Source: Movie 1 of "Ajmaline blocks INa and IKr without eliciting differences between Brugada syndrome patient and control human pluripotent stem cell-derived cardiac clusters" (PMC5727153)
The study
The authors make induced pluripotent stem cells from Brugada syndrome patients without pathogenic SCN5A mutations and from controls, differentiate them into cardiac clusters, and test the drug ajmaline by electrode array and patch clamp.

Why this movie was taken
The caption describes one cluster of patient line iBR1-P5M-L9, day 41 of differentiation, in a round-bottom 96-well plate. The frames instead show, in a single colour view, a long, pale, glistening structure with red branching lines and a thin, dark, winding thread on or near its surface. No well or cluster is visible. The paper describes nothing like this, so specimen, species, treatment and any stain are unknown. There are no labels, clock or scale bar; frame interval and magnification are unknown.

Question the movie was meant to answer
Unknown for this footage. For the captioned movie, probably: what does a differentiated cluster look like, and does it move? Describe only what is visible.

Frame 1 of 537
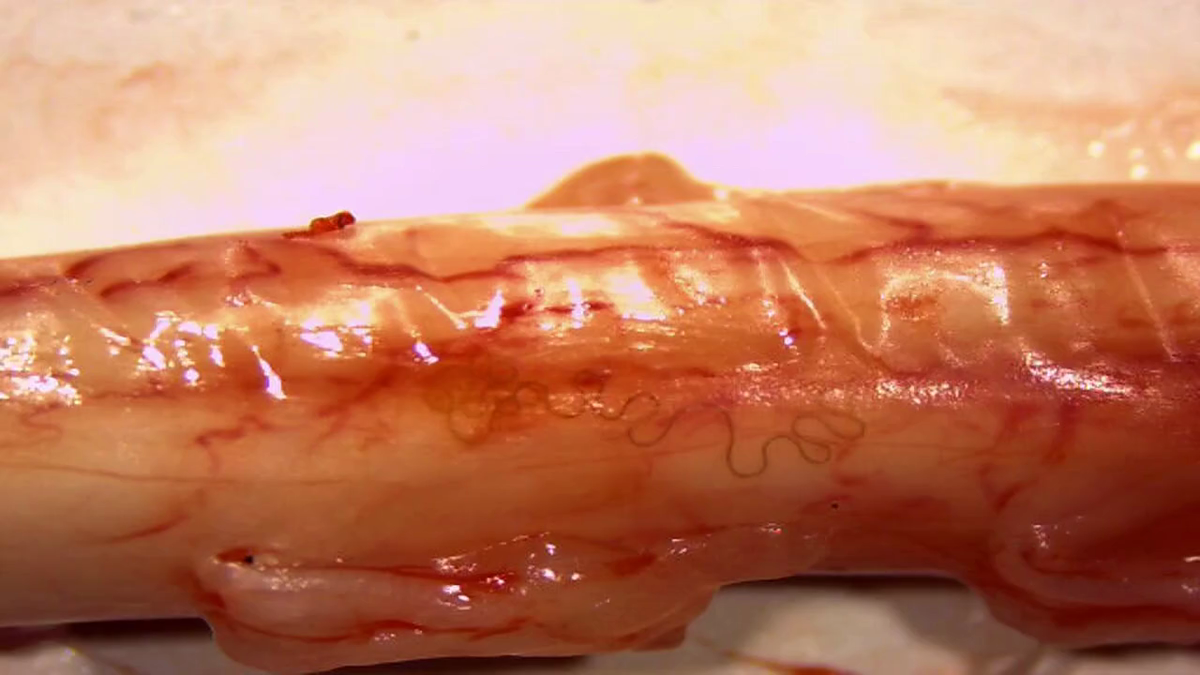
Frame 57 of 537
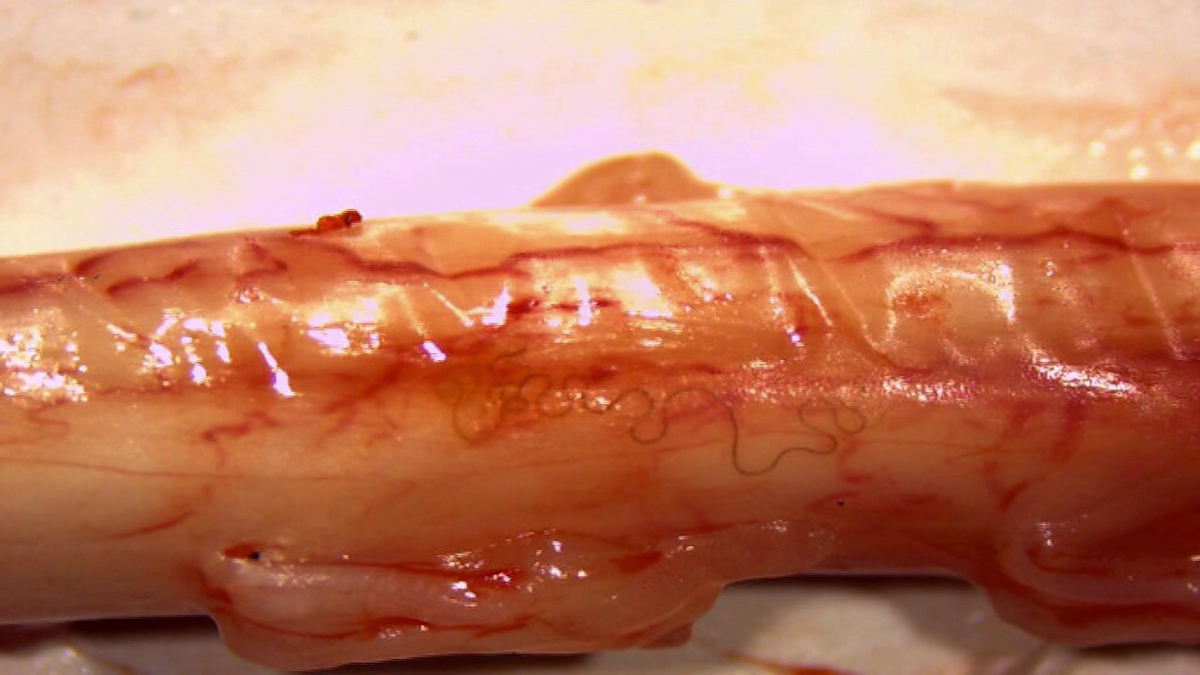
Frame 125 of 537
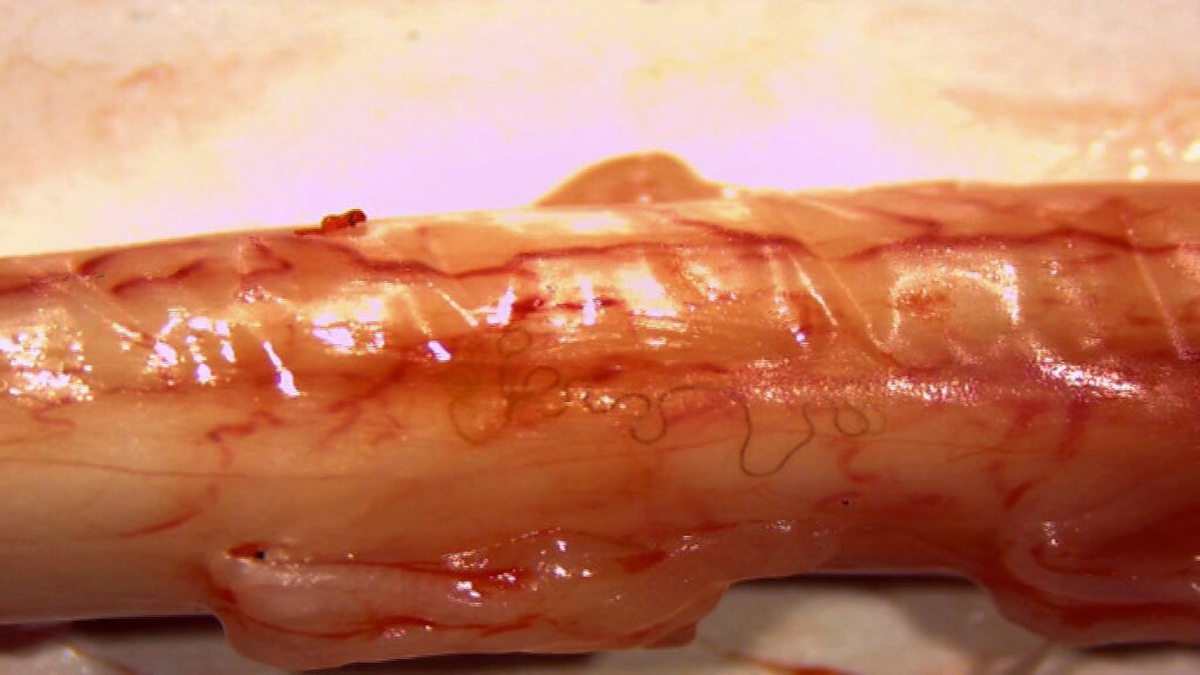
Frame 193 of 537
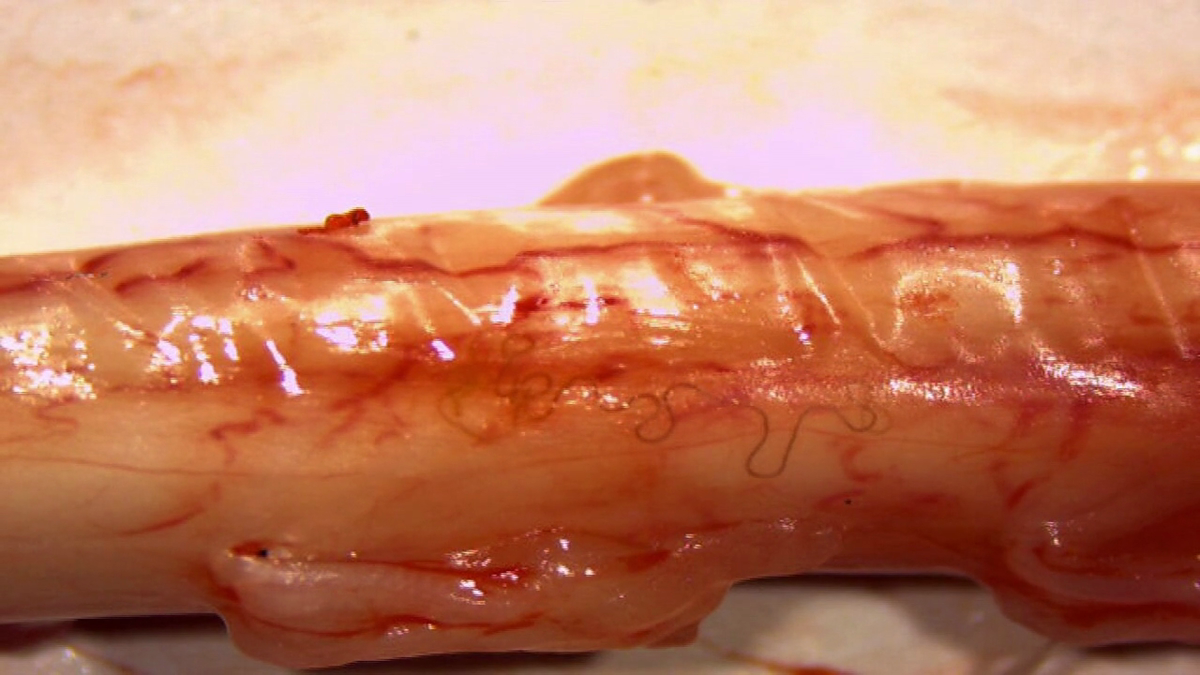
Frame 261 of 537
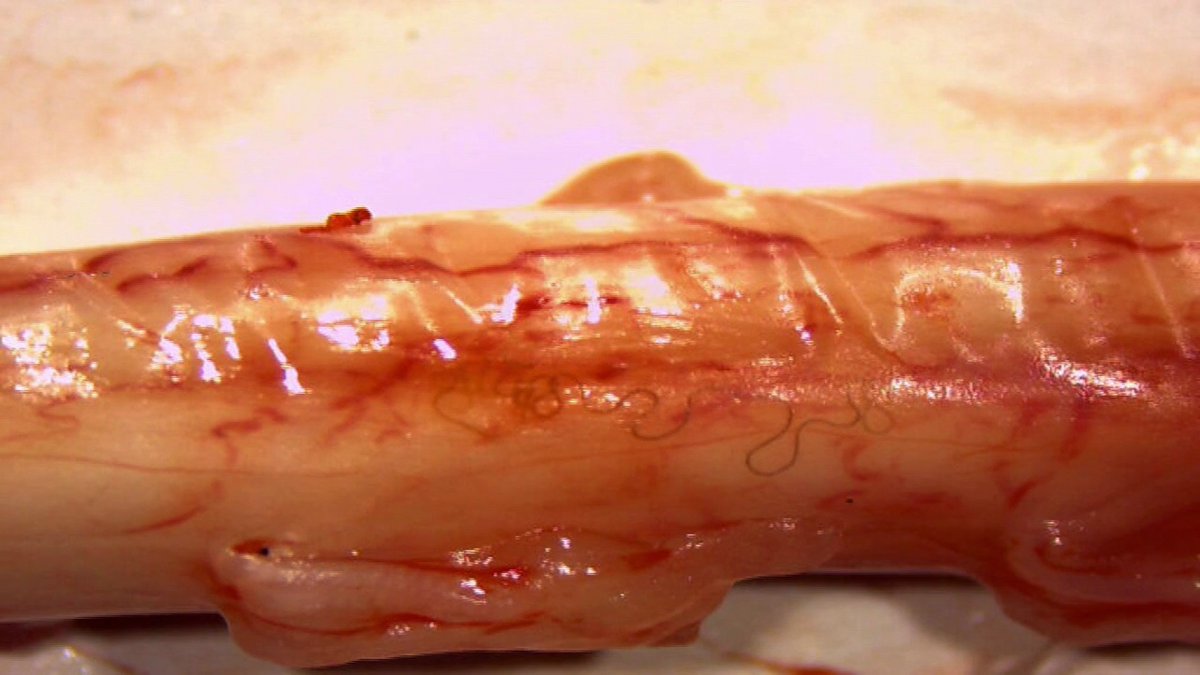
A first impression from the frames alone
A living, self-bending worm on or under the covering of a vascularised cord, in a file captioned as a cardiac cluster. Seen: the thread keeps a nearly even width and does not branch. It forms and undoes a ring (closed about 193, open about 261, re-formed by 537) and a teardrop (329, open by 397, re-formed by 537), while neighbouring vessels keep their layout. No well, cluster or beating is visible. Established: nematodes bend by longitudinal muscle acting against a pressurised body cavity. Inference: this is a live parasitic roundworm filmed at dissection. The oblique pale strands suggest rootlets of a spinal cord. Live worms on dissected spinal cord have been described before, so the worm itself need not be new, but the background explains none of it.

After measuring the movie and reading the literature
Threadlike worm writhing on a probable spinal cord
One movie filed with a heart stem-cell paper instead shows a thin, very probably living roundworm bending on or just under the covering of what looks like an animal's spinal cord, a sight already described and filmed in a cat carrying the parasite Gurltia paralysans.

One movie of one specimen was available, so nothing here is replicated. The organism cannot be identified from the pixels: no head, tail, scale or host record is visible.

What is seen is a long, glistening, blood-streaked cylinder with a dark thread bending over its pale flank. Surface vessels and paired oblique strands make a spinal cord the best reading, by judgement alone. No cardiac cluster appears.

The movement is real. The specimen creeps about 30 pixels sideways, so I aligned frames on the tissue and let each region find its own best shift. Across 480 frames the main loop keeps a pattern correlation of only 0.09 and the left ring 0.21, while three vessel regions keep 0.48 to 0.76 (8 pairs each). The vessels are not perfectly stable, so the tissue deforms a little. The thread's width is 5.0 to 5.9 pixels in 17 of 17 frames. The main loop's left limb stays within 23 pixels in all 135 aligned frames while the right edge ranges over 64, and their shifts do not go together (r = -0.19). Such local, reversible bending fits a muscular worm better than a drifting fibre. Muscle was not tested.

The first reader's loop history holds in part. The main loop closes or crosses at about 309-345, in 10 of 10 sampled frames, and is open by 369. Near the end a teardrop-like outline returns. My automatic test calls it closed, but by eye the limbs run separately into glare, so closure there is undecided. The left ring at 193 is not fully closed, and the later rounded loop lies elsewhere; re-formation of the same ring is not shown. Coils in the yellow-brown patch and a blurred loop at far right leave open a second worm.

The source paper offers no explanation. Its movie is captioned as a contracting cluster, and all six figures and the supplement text contain nothing similar. A wrong file is the plain account.

The biology is known. PMC10834738 describes moving adult Gurltia paralysans near dorsal rootlets of a cat's cord, with a video that I could not view. The proportions would suit that worm, but deer meningeal worms are not excluded. These loops lie over vessel-free tissue, hinting at a position outside the veins, yet the subarachnoid space is already a listed site.

Verdict: very probably a live worm, probably on a spinal cord, in a misfiled movie; biologically ordinary. The file's provenance is worth asking the publisher about.

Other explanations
1. Another nematode of the nervous system (Parelaphostrongylus or Elaphostrongylus in a ruminant; Angiostrongylus in another host), about 40%, included within the live-nematode reading. For: known in the central nervous system or its membranes (a check for A. cantonensis in hedgehog brain; others established knowledge). Against: nothing measured excludes the deer worms; A. cantonensis in a small host's cord should look relatively thicker (inference).
2. Passive fibre or hair moved by fluid or an unseen tool, about 5%. For: no end or cuticle resolved; the tissue surface is wet. Against: limbs move independently (r = -0.19) with one nearly fixed, and the loop closes and reopens. No direct test of passivity was possible.
3. Vessel or rootlet carried by tissue movement, under 2%. For: vessel regions do lose some correlation. Against: the thread loses far more even after local shifts.
4. Registration, compression or duplicated-frame artefact, under 1%. Against: the shape change is plain in raw frames.
5. Another organ (oesophagus, tendon, large vessel), about 15%. For: no cross-section. Against: oblique strands and longitudinal surface vessels.

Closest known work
Nearest, opened: PMC10834738 (text; its images and video could not be viewed). Gurltia paralysans in a Chilean cat, 2024. Same: moving adults seen through a dissecting microscope near dorsal rootlets, congested leptomeningeal vessels, video supplied. Differs: species shown there by anatomy and PCR; worms said to lie in a vein; published after the 2017 paper. Same footage or not: unknown. Left as new: nothing firm.
PMC8707030 (opened in passages): adults in meningeal veins and subarachnoid space; male 12-18 mm by 72-103 um, female 20.5-30 mm long. Already covers a position outside veins.
PMC9324590 (opened in passages): review; submeningeal congestion, motile adult in a cat's eye.
PMC6702795 (opened in passages): A. cantonensis in the subarachnoid space of hedgehog brain; different host and site, no film found.
Not opened, from search only: PMC7401636, PMC7694988, PMC8781038 (feline gurltiosis), PMC9020814 (P. tenuis).

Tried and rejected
Drift as the cause: smooth and shared across regions, rejected. Splices: only regular near-duplicates found. Tissue deformation: real but too small, tested with local shifts. Automatic loop-closure test: agrees with the eye at 309-345, disagrees or is undecided elsewhere, so it is not used alone. First script ran out of memory after the frame differences. Speed and bending frequency: not measurable. Automatic skeleton length merges crossings, so it is not used as body length. Literature searches gave no proven owner of the file.

